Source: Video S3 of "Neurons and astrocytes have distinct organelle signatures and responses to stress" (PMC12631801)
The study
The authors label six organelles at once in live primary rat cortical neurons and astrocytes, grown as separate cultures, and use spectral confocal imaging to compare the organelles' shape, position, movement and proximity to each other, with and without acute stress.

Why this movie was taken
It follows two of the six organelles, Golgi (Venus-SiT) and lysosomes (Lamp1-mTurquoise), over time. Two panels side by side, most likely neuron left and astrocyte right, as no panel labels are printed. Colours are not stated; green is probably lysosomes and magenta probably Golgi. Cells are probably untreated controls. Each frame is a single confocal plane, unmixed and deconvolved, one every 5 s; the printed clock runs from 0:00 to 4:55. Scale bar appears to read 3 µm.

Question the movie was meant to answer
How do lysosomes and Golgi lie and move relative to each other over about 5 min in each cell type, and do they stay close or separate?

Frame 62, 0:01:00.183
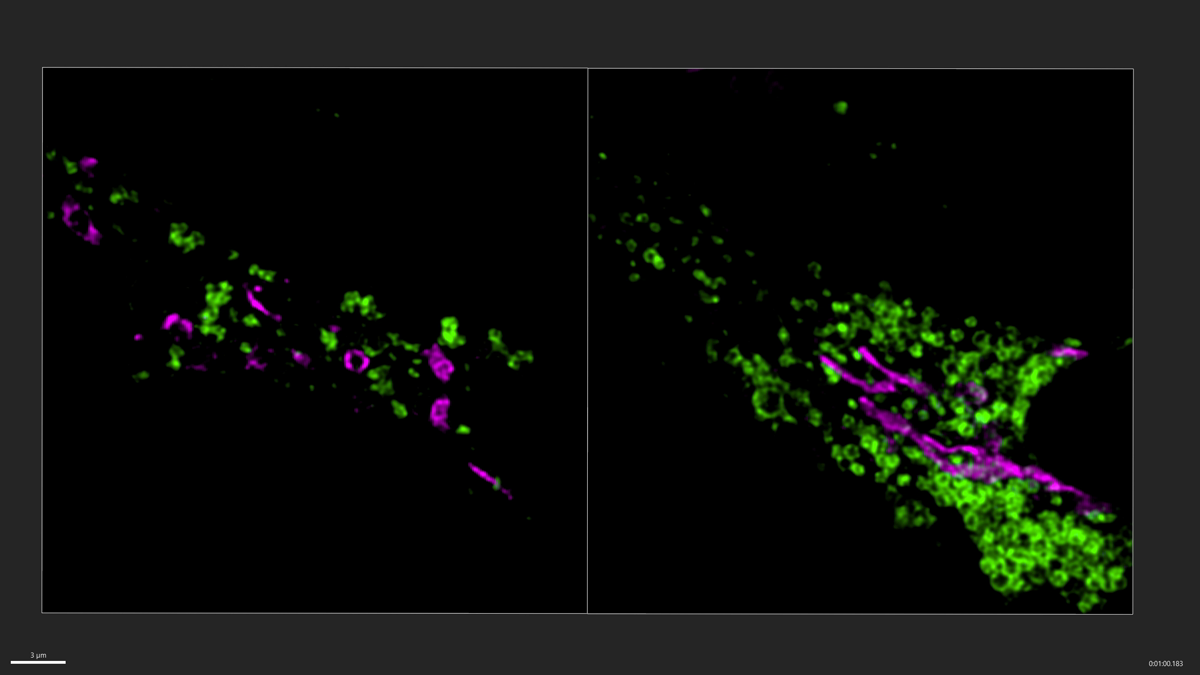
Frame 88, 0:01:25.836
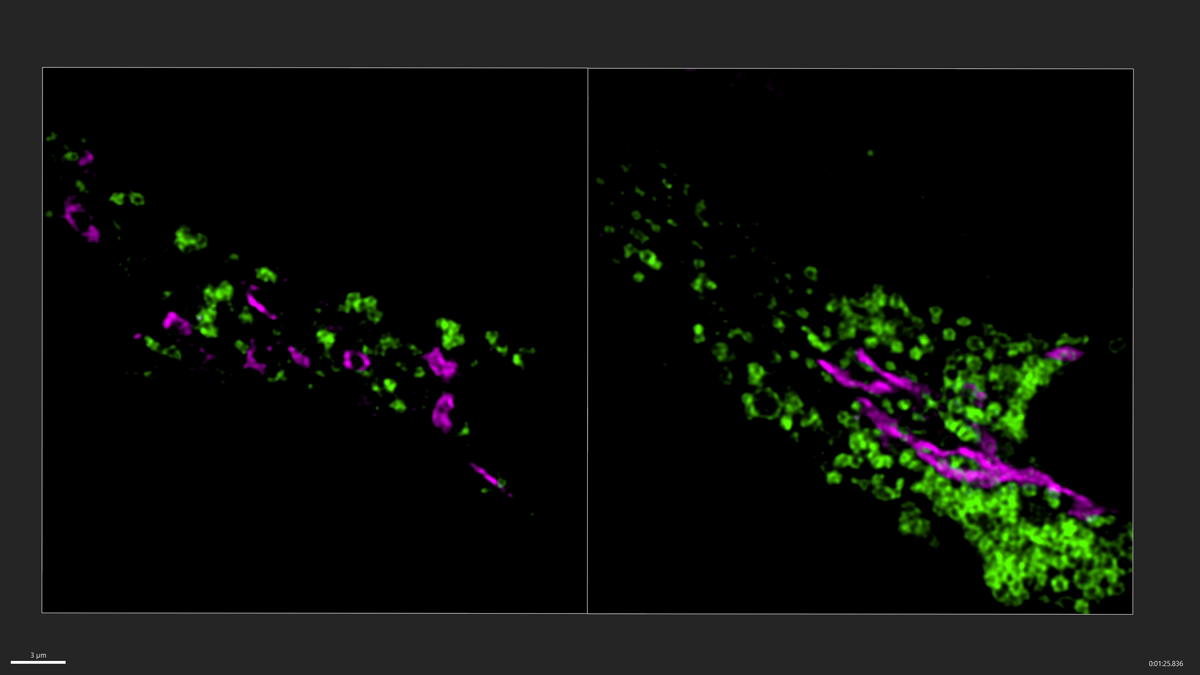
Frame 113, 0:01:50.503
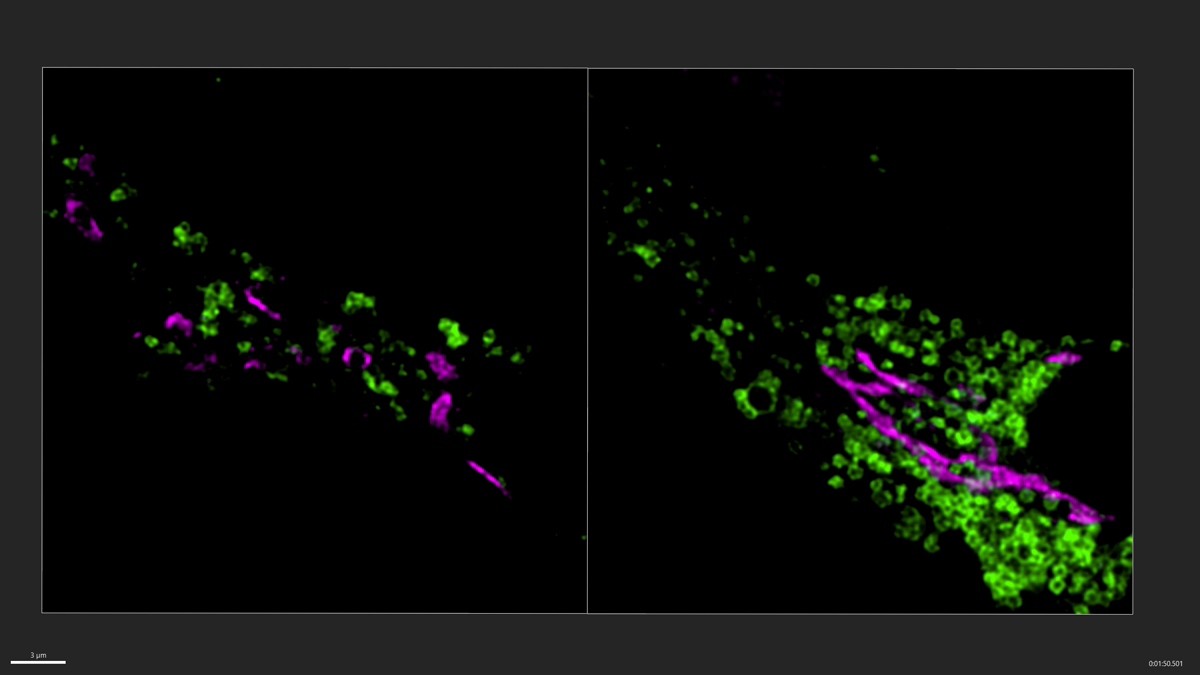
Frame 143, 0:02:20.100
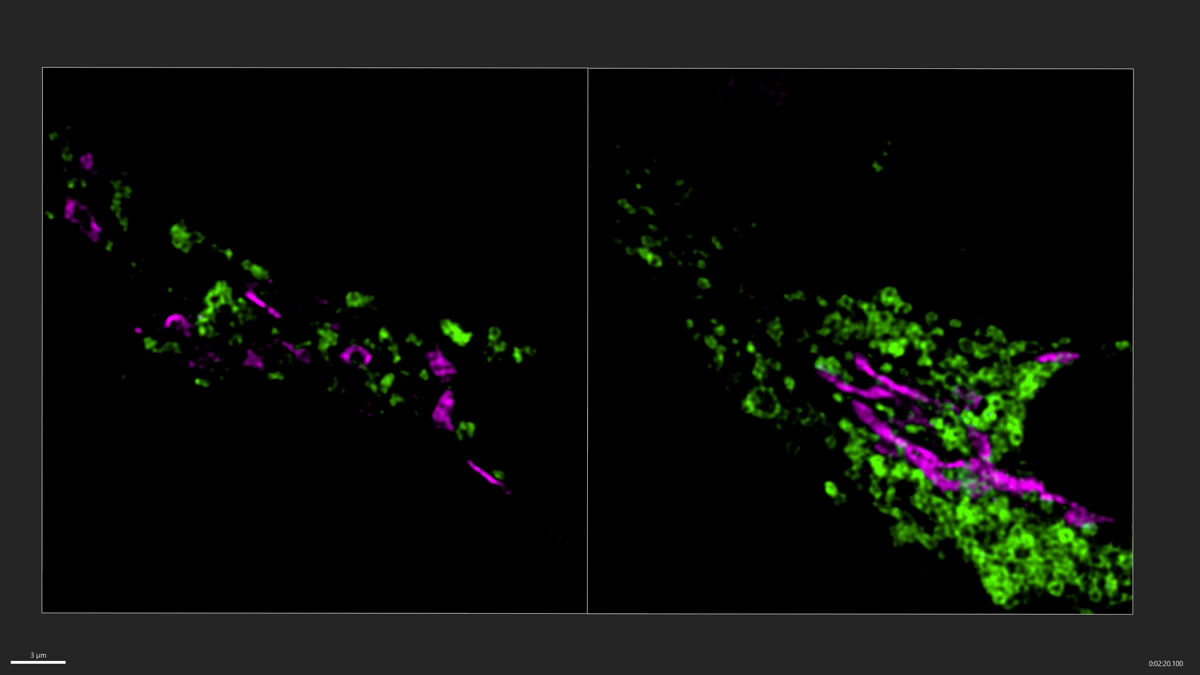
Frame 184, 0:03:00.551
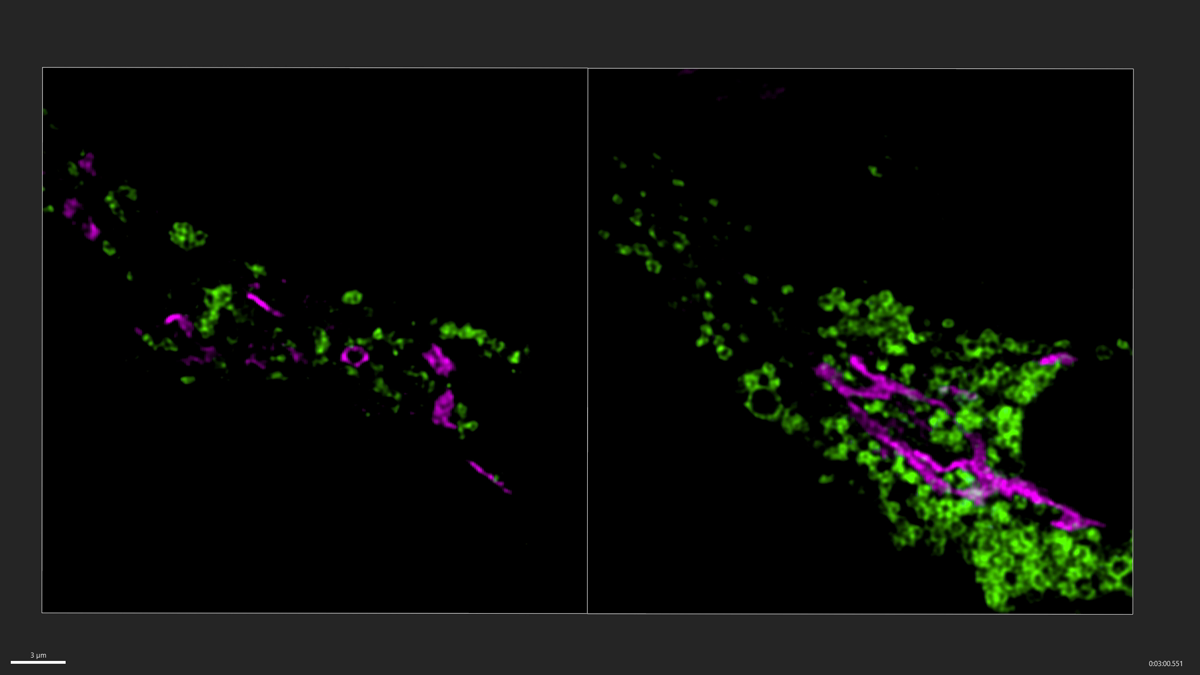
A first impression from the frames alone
A roughly 2 µm Lamp1 ring forms out of a cluster, gathers smaller rings, deforms, and gives way to a persistent ring of about 1 µm. Seen: small Lamp1 bodies occupy this spot early. A large, open, thin-walled ring appears near frame 60 and is round at frames 86-120. It is lost near 163-171, returns at 180-206, becomes angular or pinched by 219-240, and then fades. A smaller, thicker-walled ring beside it stays distinct to the end. It is clearly larger than its neighbours. Inference: one enlarged endolysosome may be exchanging contents with the docked rings and then giving up membrane or volume. A hollow arrangement around an unlabelled body, such as a lipid droplet or phagosome, would also fit. The reversible loss at 163-171 shows that focus alone can hide the ring, so the final loss is ambiguous.

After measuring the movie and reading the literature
A large lysosome blurs, returns and fades
In one rat astrocyte a hollow, Lamp1-coated body roughly 1.6 µm across appears among smaller lysosomes, briefly blurs out, returns and later fades within five minutes; this most simply fits a large lysosome-like vacuole moving through a thin image plane, but the movement was not tested directly and fusion or shrinkage is neither shown nor excluded.

What this rests on: one ring in one astrocyte, with one loss and return. The deciding tests, a z-stack and a fluid-phase cargo, could not be run. Why the ring appears and fades is therefore untested.

Astrocyte lysosomes vary in size and constantly touch one another. The first reader proposed that a large Lamp1 ring forms from a cluster, exchanges contents with small rings and gives way to a smaller one.

The ring is real. The file holds 60 distinct images, one every 5 s. A bright cluster occupies the spot until a ragged ring shows at 55 s, open by 60 s. At its sharpest it is 1.5-1.8 µm across, depending on the fit, with a continuous wall. It is lost at 160 and 165 s, is back at 170 s, deforms after about 215 s and fades.

Supplement 5 shows the same astrocyte at the same times with other organelles. It is not an independent repeat. At frames 186-216 ER-colour signal is 7-9 in the lumen against 52-59 around it, which supports one hollow compartment. ER is shown only at about frames 123-222, so onset and final fading lack this test. A lipid droplet is not excluded by colour, because that channel may not be displayed.

Movement through focus is the simplest account of the loss, but the evidence is mixed. Lumen Lamp1 signal peaks during the loss, yet was already raised at frames 145-161. Lumen ER also rises modestly. There was no whole-field focus jump, and a mitochondrial spot at the rim stayed visible, so movement would have to be local. At onset, a mitochondrion lay at the site 10-15 s earlier: arrival and inflation both fit.

The proposed life history is not shown. I resolved no small ring opening into the large one. The 1 µm ring was already a separate neighbour by frames 200-210 and coexisted with it. Late fitted diameters are smaller, 1.2-1.6 µm, which could mean shrinkage, but the broken wall makes those fits poor. Late whole-field sharpness and Golgi signal also change.

Another large ring lies beside the nucleus in the same cell. The paper notes larger-looking astrocyte lysosomes; Figure 4F uses this cell for Golgi contacts. Figures 1, 3 and 5-7 were not opened. The nearest opened paper, PMC11498936, already times endosome fusion and disappearance from focus.

My judgement: a large endolysosome-like vacuole moving through focus, about 60%; fusion at the start or membrane loss at the end about 20% each.

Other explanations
1. Rapid fusion makes the vacuole at 50-60 s (about 20%). For: a bright cluster is replaced by an open ring within two time points; speed compatible with published 20-50 s fusions; a mitochondrion vacates the place. Against: no merging boundary seen; small bodies remain on the rim. 
2. Membrane or volume loss after about 215 s, by fission or bridge fusion (about 20%, may combine with 1 or with movement). For: deformation, lower late fitted diameters in both fits, and a neighbour that stays bright. Against: fits poor and not monotonic; the neighbour was already separate. 
3. Small lysosomes around a non-lysosomal body such as a lipid droplet (about 8%). Against: thin continuous wall at frames 85-120 and 181-201. No magenta above threshold in 5 sampled Supplement 5 frames, but whether that movie displays the droplet channel is unknown, so this does not exclude a droplet. 
4. Lysosomes around cytoplasm (under 3% at frames 181-216): ER exclusion. Not testable by ER before frame 123 or after 222. 
5. Processing artefact (under 3%): persists over many independent images; deconvolution may still sharpen the hole. Supplement 5 uses the same data, so it does not test this. 
Lamp1 overexpression may enlarge or cluster lysosomes; no unlabelled control was available.

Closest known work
Nearest: PMC11498936 (opened at passages). Live late-endosome fusions in yolk-sac endoderm: homotypic fusion rounds up in 20-50 s; heterotypic fusion makes the late endosome shrink and disappear from the focal plane in 90-250 s. Same: time scale and appearance. Different: giant vesicles and content markers that show mixing; here neither is shown. 
PMC7391398 (opened at passages): LAMP1-EGFP rat astrocytes with large-diameter lysosomes linked to exocytosis after interferon gamma. Same: cell and marker. Different: no such ring followed in time in the passages read. 
PMC8610251 (opened at passages): lysosome fusion-fission, kiss-and-run and enlargement under PIKfyve inhibition. Different: drug-induced, macrophages and RPE cells. 
PMC6972631, lysosome size review (abstract in search only; not opened). 
Left as new: only one timed example, in an untreated-looking astrocyte, of a 1.6 µm Lamp1 ring with six-organelle context.

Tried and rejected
The automatic ring finder reported many rings of 1.3 µm or more in every frame listed. Many are probably gaps between packed lysosomes, but they were not checked one by one; taken at face value they count against this ring being exceptional. No size distribution is claimed. An earlier version returned nothing, and the first loading script failed. Flood-filled lumen area leaked in many frames, so no area time course is claimed; unleaked values are about 1.3-1.55 µm² at frames 100-120 and 181-211. The focus script printed every step before stopping at an index error; it found no jump. Lumen content for mitochondria, peroxisomes and Golgi was judged by eye only.

